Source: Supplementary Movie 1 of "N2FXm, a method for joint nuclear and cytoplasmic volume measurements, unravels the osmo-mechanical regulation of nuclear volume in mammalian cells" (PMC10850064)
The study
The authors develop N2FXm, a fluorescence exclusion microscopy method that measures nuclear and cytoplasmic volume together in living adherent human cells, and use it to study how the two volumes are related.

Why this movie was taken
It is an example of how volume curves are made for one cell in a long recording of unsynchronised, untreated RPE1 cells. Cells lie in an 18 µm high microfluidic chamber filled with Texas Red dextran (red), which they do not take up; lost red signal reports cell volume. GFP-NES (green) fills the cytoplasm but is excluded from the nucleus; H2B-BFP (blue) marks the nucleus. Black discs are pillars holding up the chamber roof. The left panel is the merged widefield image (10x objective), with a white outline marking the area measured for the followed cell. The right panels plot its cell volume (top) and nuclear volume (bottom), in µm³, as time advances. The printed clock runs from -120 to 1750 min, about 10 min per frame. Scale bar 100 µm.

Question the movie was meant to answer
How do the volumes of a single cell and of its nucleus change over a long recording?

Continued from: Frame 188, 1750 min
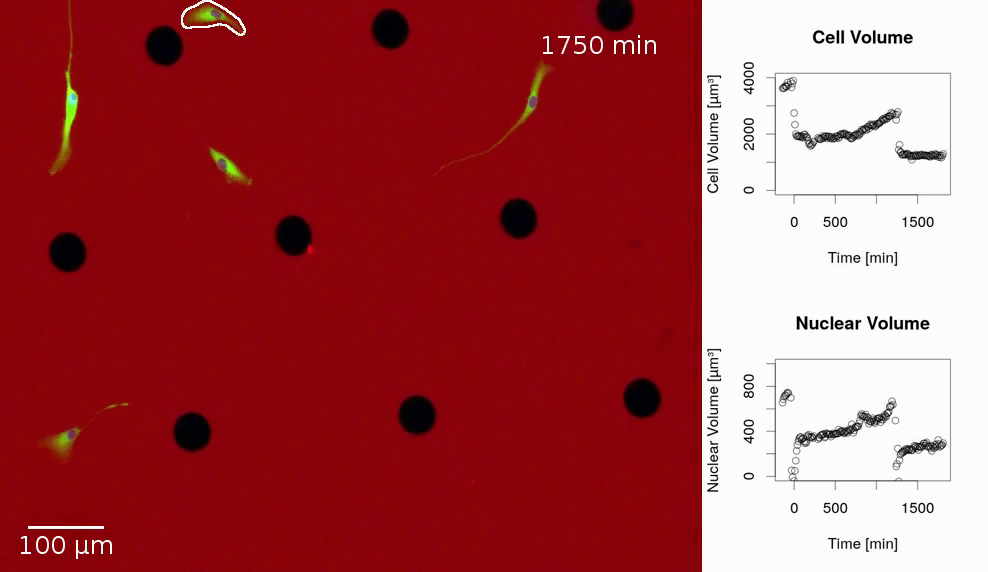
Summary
RPE1 cells grow by adding macromolecules and water, and the nucleus probably adjusts its volume through nuclear transport and osmotic balance. The followed cell reached about 3,900 µm³, with a nucleus near 740 µm³, then rounded and divided around 0 min. Its nuclear reading collapsed as GFP-NES flooded the chromatin, presumably at envelope breakdown, and one daughter was followed from about 1,900 µm³, its nucleus refilling to 340 µm³ by 80 min. That daughter crawled persistently, dipped to 1,600 µm³ near 200 min and recovered. It gained little volume until about 750 min, although its nucleus crept up to 440 µm³. It then grew steadily to about 2,750 µm³, its nucleus reaching 660 µm³ by 1150 min, and rounded by 1190 min. It divided by 1210 min, about 21 h after birth if the apparent imaging gaps are counted. The next followed daughter stayed near 1,250 µm³ to 1750 min, while its nucleus rose from about 240 to 295 and then scattered around 255–280 µm³.

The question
The movie answers clearly for this one lineage, but only partly for cells in general. Cell volume halves at division and stays nearly flat for hours; in the one full cycle it then rises until the next mitosis (frames at 240, 600, 1070 and 1750 min). Nuclear volume follows the same broad course, but vanishes as a measurable compartment in mitosis and refills within about 80 min after the first division. Once refilled, the nucleus fills mostly 18–25% of the cell, so the two are coupled loosely rather than strictly proportional: the nucleus enlarges while cell volume is flat and jumps near 770 min. Only one full cycle is covered, without a cycle marker. Cell shape may bias some points, as do outlines that cut a touching pair or miss a thin tail.

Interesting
1. The lineage shrinks: the cell divides at about 3,900, then 2,750 µm³, growing only 1.4-fold in between. It may be returning from an unusually large size, or growth may be limited by light or chamber conditions. The drop is clear, its cause unknown. Compare many lineages under reduced illumination and renewed medium.

2. The nucleus steps from about 440 to 540 µm³ between 740 and 780 min, as the cell narrows, then partly falls back after 840. This could be S-phase entry, a mechanical effect or thickness bias, though the reading stays high while the cell regains its spread area. Confidence in a real volume change is moderate to low. Test with a PCNA or FUCCI reporter and confocal nuclear volumes, with cells confined on narrow adhesive lines.

3. The first daughter's sister enters mitosis with a fibre about 160 µm long. It shortens to about 85 µm as its tip lets go during rounding, yet still tethers the cell, and one of its daughters spreads along it by 1030 min. Adhesions retained in mitosis may guide respreading, as retraction fibres do in other cells (PMC7614879). Confidence is moderate, from one event. Image integrin and paxillin, and cut the fibre by laser before anaphase.

